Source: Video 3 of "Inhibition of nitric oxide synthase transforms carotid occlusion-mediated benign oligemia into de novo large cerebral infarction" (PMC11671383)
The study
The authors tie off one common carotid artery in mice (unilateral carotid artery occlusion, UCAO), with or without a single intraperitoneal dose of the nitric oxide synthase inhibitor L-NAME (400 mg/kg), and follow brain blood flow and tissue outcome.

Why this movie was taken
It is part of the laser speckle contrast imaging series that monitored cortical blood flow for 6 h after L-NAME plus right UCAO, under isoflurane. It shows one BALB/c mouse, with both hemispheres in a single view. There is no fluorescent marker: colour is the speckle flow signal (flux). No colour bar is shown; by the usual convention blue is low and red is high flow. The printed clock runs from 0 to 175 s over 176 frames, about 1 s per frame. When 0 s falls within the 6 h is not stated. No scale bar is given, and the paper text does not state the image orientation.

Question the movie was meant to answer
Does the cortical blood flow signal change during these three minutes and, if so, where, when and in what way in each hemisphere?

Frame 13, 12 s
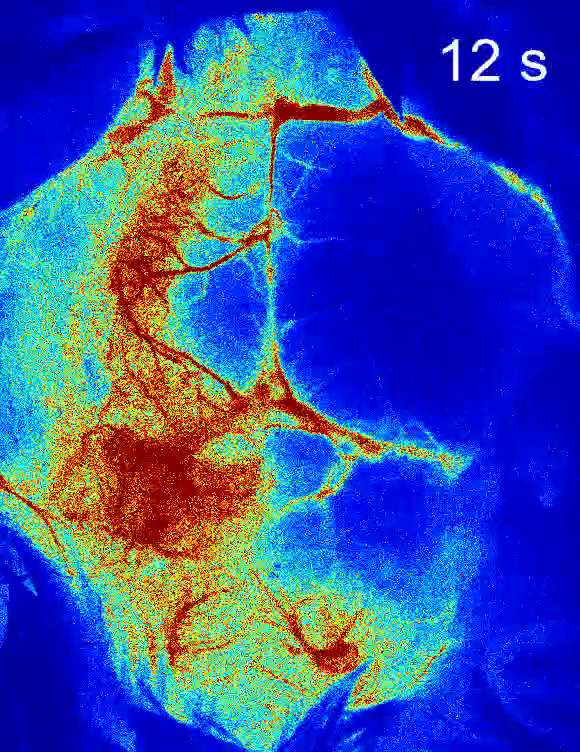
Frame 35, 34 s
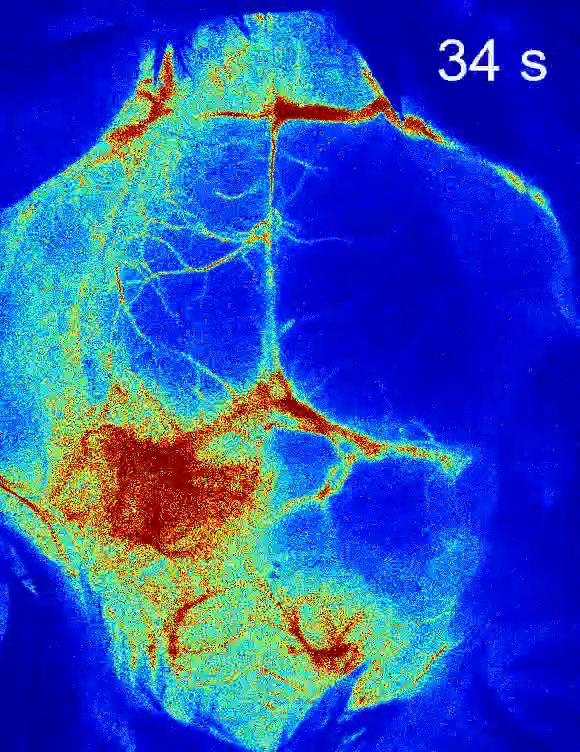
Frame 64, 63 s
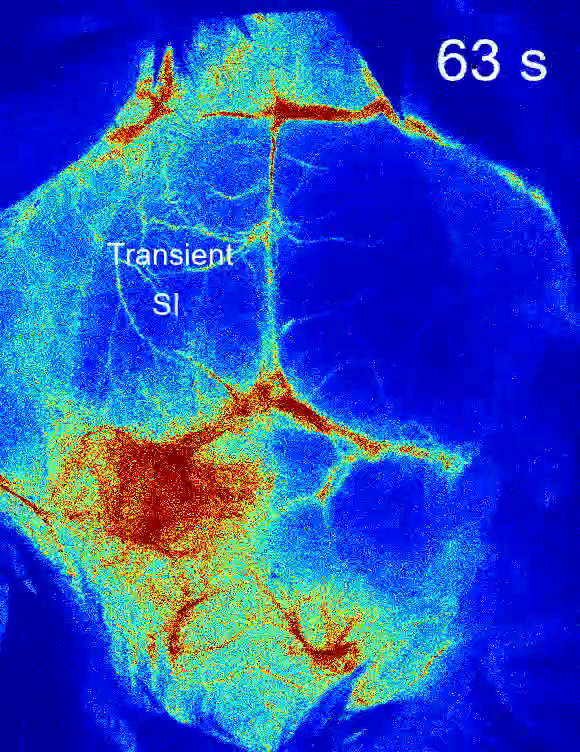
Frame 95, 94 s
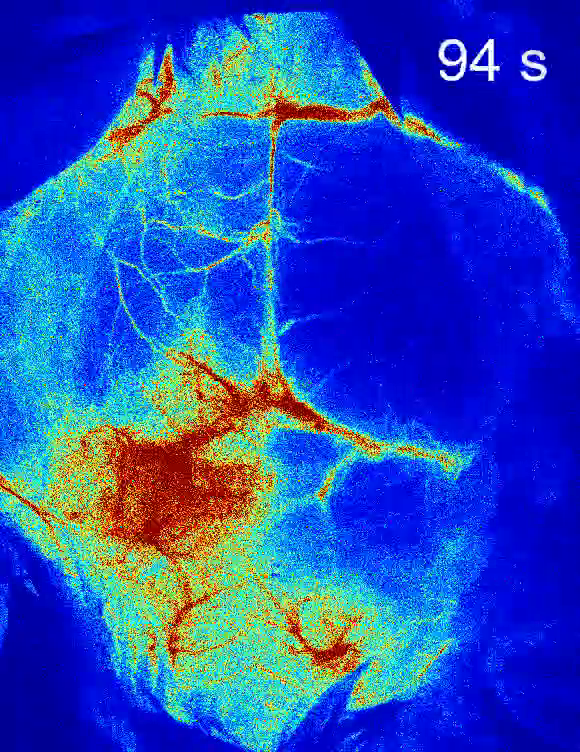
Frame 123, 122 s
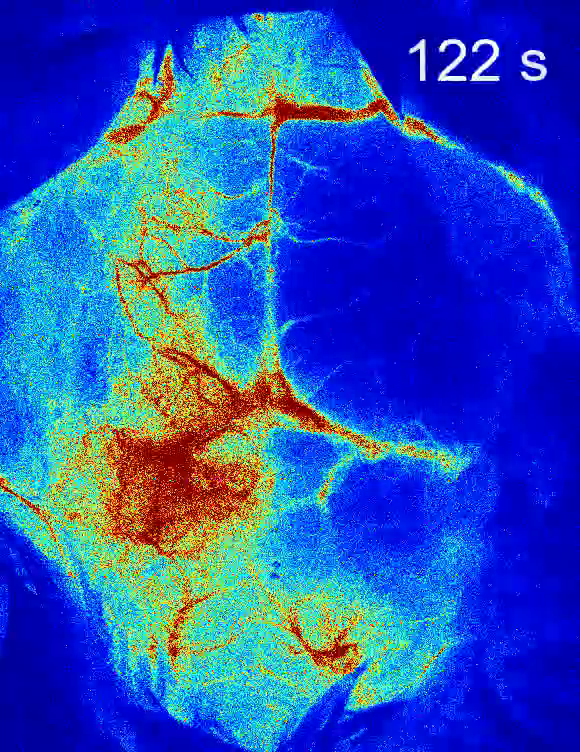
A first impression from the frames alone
The sinus passes through two brief flow minima, one during the loss and one during the return, with more signal between them. Seen: the segment fades at about 24-26 s, regains intermediate signal during the deep deficit, fades again at about 113-117 s, then strengthens. The sinus in front of the forward vein keeps its flow. At both minima the forward vein is in transition and still, or again, carries fairly strong flow. Inference: the segment may link two outlets, so its direction flips when forward vein inflow crosses a balance level. Speckle reports speed without direction, so each reversal would appear as a minimum. The deficit may therefore redirect venous drainage reversibly.

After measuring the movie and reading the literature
Brain's midline vein may briefly run backwards
In one mouse, during one collapse and recovery of blood flow on one side of the brain, a stretch of the large midline vein nearly stalled twice, once on the way down and once on the way up, which would fit its blood turning round and later turning back, although direction was not measured.

This mouse has lost most flow on its right side, and a wave of ischemia crosses the left cortex and recovers. The first reader noticed that a stretch of the midline sinus fades twice. It does, in all three parts measured. Between the forward vein junction and the rear confluence, flux reaches a minimum at 24-26 s, regains an intermediate level during the deepest deficit, falls again at 112-117 s and then strengthens. A search of every pixel for this pattern finds this segment and only specks elsewhere. Flat controls and a shift of 0.1 pixel or less exclude camera and display causes.

The reader proposed that the segment joins two outlets and flips direction. Direction was not measured and cannot be from speckle. The one cue inside the movie, the streaming pattern across the sinus, does not change between states, so it gives no support. What supports reversal is indirect. After the first minimum the sinus speeds up while the vein feeding it is still slowing, and a whole-field search finds no other visible vessel supplying that rise. The reader's own test, equal feeding flow at both minima, gives a mixed result: the forward vein stub matches within 8 units in 3 of 3 segments, its lower part is 11-20 units lower the second time, and the rear vein does not match. Mean flow over 105 left-side blocks is close, about 10 units lower the second time, but only 10 of 105 single blocks match within 5%. Sinus speed plotted against one lateral block forms a V better than a line, most clearly in the front part (R2 0.95 against 0.72), with unequal arms over the whole movie and a weak V near the crossings in the middle part. A rectified model without reversal fits the vein data better overall, though it cannot produce the re-rise.

I therefore hold reversal as the best single explanation, about 65%, ahead of takeover by a hidden tributary or exchange between stacked channels. Mice have both front and rear sinus outlets (PMC10944460), so it is anatomically possible.

This is one event in one animal. It did not repeat in the two other speckle movies: Video 1 is saturated, and in Video 2 the sinus simply follows the tissue. The paper shows this event in Figure 2C but analyses only cortical regions. Ten searches found no direction switch of the sinus driven by spreading ischemia. Doppler OCT during a wave would settle it.

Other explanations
1. Near-stagnation, then same-direction flow supplied by another tributary (about 20%). For: bridging veins join the segment; the rectified model fits the plateau; lateral pattern unchanged. A feeder below the surface would be invisible. Against: no visible donor in a whole-field search, and it must happen in mirror image on recovery.
2. Two superposed channels exchanging dominance (about 10%). For: PMC10944460 describes two connected parallel streams in the rostral sinus; minima stay above background. Against: the lateral shape barely changes between states.
3. Transient compression of the sinus as tissue volume changes (about 4%). For: timing tied to the wave. Against: it must occur twice and relax during the deepest deficit.
4. Motion, exposure, display scaling or splicing (under 1%). Against: flat controls, shift 0.1 px or less, smooth frame differences.

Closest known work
PMC10944460 (opened in passages; nearest): mouse sagittal sinus with rostral streams to the rostral rhinal veins plus a caudal confluence, sinus flow reduced in cerebral malaria. Same: two-outlet anatomy and falling sinus flow. Differs: days, no direction switch in the passages read. Left as new: a double minimum within one 3-minute event, suggesting reversal and return.
PMC11671383 (opened): same movie, no venous analysis.
PMC8301421 (opened in passages): rat sinus ligation, collateral and retrograde filling on venography; mechanical block, not falling inflow.
PMC9714680 (opened in passages): rat spreading depolarization with directional Doppler of penetrating vessels; no sinus, no reversal in the passages read.
PMC11816831 (abstract opening only, not opened): swine sinus occlusion causing spreading depolarization; opposite causal order.
From memory, searched by title and not returned: capillary reversals upstream of occluded venules; a lead only.

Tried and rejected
Lateral lane pattern as a direction cue: no difference beyond noise or drift. Rear vein as the controlling variable: levels do not match. Mass balance of the anterior sinus with signed against unsigned flow: R2 0.81 and 0.82, uninformative and very slightly against the signed version. V against cubic in short windows: lower residual in 6 of 6 but clear in only one or two, so cusp shape alone was not relied on. Single-block level match: not general, 10 of 105. Video 1 as control: saturated. Overlay frames were excluded from the model fits.

